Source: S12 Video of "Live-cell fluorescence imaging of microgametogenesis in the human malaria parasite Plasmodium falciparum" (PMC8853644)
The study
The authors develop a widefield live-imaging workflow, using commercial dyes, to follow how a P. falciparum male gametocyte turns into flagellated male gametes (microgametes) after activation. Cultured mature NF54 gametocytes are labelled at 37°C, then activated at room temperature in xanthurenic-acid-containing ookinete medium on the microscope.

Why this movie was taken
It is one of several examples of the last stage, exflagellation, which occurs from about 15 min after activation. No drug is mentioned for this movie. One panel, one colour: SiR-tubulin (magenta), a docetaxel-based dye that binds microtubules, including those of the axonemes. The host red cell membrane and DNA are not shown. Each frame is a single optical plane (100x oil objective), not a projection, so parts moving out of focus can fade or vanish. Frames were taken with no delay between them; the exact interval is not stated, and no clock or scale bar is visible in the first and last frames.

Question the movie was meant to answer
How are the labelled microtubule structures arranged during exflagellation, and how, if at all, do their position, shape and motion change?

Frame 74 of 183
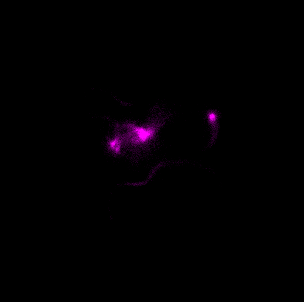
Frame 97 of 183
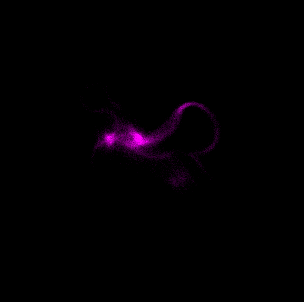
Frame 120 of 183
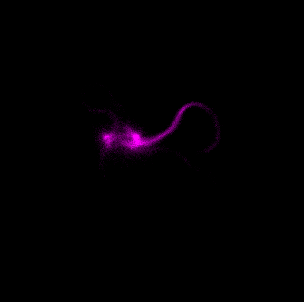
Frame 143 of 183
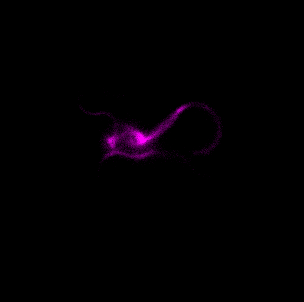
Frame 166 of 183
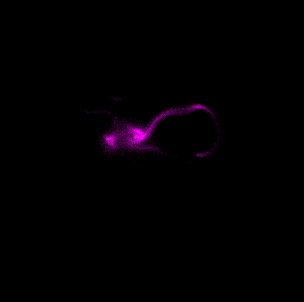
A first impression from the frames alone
Slow strokes of the long axoneme repeat in one order, possibly a one-handed three-dimensional loop. Seen: the shaft passes through the same sequence about three times. It sags (63, 125, 146), leaves focus (73-79, 136, 151-157), returns straight or bowed the opposite way (84, 141, 162-167), then straightens and sags again (97-125, 177-183). The return toward the bowed side happens mostly out of focus, while much of the swing back is in focus. Inference: a planar back-and-forth stroke should look similar both ways, so this asymmetry suggests a slow loop with a preferred handedness. The sagged state lasts very different times (tens of frames before 132, only a few around 146), which resembles a load-and-release oscillator more than a slowed regular beat. The notes treat the strokes as side-switching or rotation and do not use their order.

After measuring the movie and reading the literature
Slowing malaria gamete tail repeats one stroke order
In one malaria male cell, one labelled tail held near both ends sank while mostly visible and came back higher after leaving focus in four of four events as it slowed, which suggests, but does not prove, a one-way three-dimensional loop with pauses.

The deciding test for a one-handed loop, the sign of z, cannot be run on this single-plane movie, and none of four other movies repeats the effect clearly. What follows concerns one axoneme and four events.

During exflagellation a male malaria cell throws out flagella. In S12 one long axoneme is held at the cell and seems stuck at its far arch, leaving a shaft between. The first reader claimed that this shaft runs through one fixed order of positions.

Offset and sharpness measured in frames 45-183 agree. The shaft is lost from focus at 72-73, 79-81, 133-136 and 150-157, and in four of four events it returns higher, by 16, 6, 17 and 10 px; the second rise shrinks to 3 px with a looser threshold. Steps in or next to lost frames average +2.1 px, others -0.55, matched by 0 of 137 circular shifts. The offset-defocus loop has one sign in four of four cycles and nine of nine sampling geometries, though one cycle is small and bounds were chosen by eye. Body sharpness and arch width hold during the losses, so this is not focus drift.

Several measurements speak against a clean picture. Descents are often blurred too, and one blurred run, frame 95, moves down. The rise at 159-170 is partly visible. The cell focus shifts about 10 px and the arch reshapes in the first two events, so rocking may contribute.

Seen: order, non-retracing path, unequal dwell. Untested: true hand, adhesion, cause of slowing, mechanism. A one-way non-planar order is the best reading for this axoneme (70%); the same 3D hand each time is an even bet, because a pass above focus looks like one below. Load-and-release is weak: one descent took about 51 frames and the next about 11, but the 148-159 return is as slow as that descent, and skew is not significant (p=0.22).

In S11 one axoneme relaxes slowly and re-bows quickly, but large steps are four up and two down (p=0.17). S14 shows no clear order; S10 and S13 were not testable.

The source paper reports motion through Z and stopping, but its text, Fig 3 and S1 Fig show no order, hand or dwell. The nearest paper opened, PMC4150949, reports fast, slow and immotile gametes; what is left as new is the position order in an anchored axoneme. One-way 3D beating is known in sperm (PMC10729817, abstract). I call it a new case of a known kind. Fast multi-plane imaging would settle the hand.

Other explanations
1. Ordinary non-planar travelling bend seen at one point. For: bends usually run in one direction, so a fixed phase order is expected; kinks move in S11. Against: nothing decisive; overlaps with the best explanation. About 55% as the drive.
2. Load-and-release oscillator. For: fast rise 132-137, unequal dwell. Against: return 148-159 is as slow as the descent before it (about 11 frames each); skew p=0.22 in S12 and 0.17 in S11. No force or time scale. About 15%.
3. Body rocking or pull by neighbouring axonemes. For: basal focus shifts about 10 px and returns as the shaft rises. Against: fixed-anchor measurement kept the loop sign in 9/9 geometries. A contribution is not excluded; about 25%.
4. Focus drift. Against: body sharpness and arch width hold. Below 3%.
5. Chance order. Four of four in one direction is 1/8 if either direction counts; 0 of 137 shifts is stronger, but frames are autocorrelated and events few. About 10%.
6. Photodamage or the docetaxel-based dye causes the slowing. Plausible; no undyed control measured; does not explain order.

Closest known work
Nearest opened: PMC4150949. P. berghei free male gametes have fast (~5/s), slow (~1/s) and immotile states. Same: slow beating and stopping. Left as new: the order of positions in one anchored P. falciparum axoneme, and its pauses.
PMC2944832 (opened): pf16 mutant gametes have lower beat frequency and amplitude; no path order.
PMC8853644 (source, opened): motion through Z noted, not analysed.
Abstracts only: PMC10729817, human sperm rotate in a conserved direction; PMC6023239, large Z excursions and alternating chirality in mouse sperm; PMC8075587, non-planar 'spinning lasso' in Euglena; PMC8048621, physics of planar and helical beats.
From memory only: a 2013 holographic study reporting microgamete waveforms of both hands. Not found and a guessed id failed; an untested lead that would weaken novelty.

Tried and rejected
Could not be run: sign of z, absolute handedness, period in seconds (frame interval not found), undyed control. Came out against or null: sawtooth skew as proof of load-and-release (S12 p=0.22, S11 p=0.17); clean repeat in S11 (4 up, 2 down). Rejected: duplicate frames, whole-field focus drift, dependence on anchor, window or threshold up to 20. Gaussian width is unusable when the shaft is lost, because black is clipped; peak height was used instead. S10, S13, S14 as quantitative replicates.

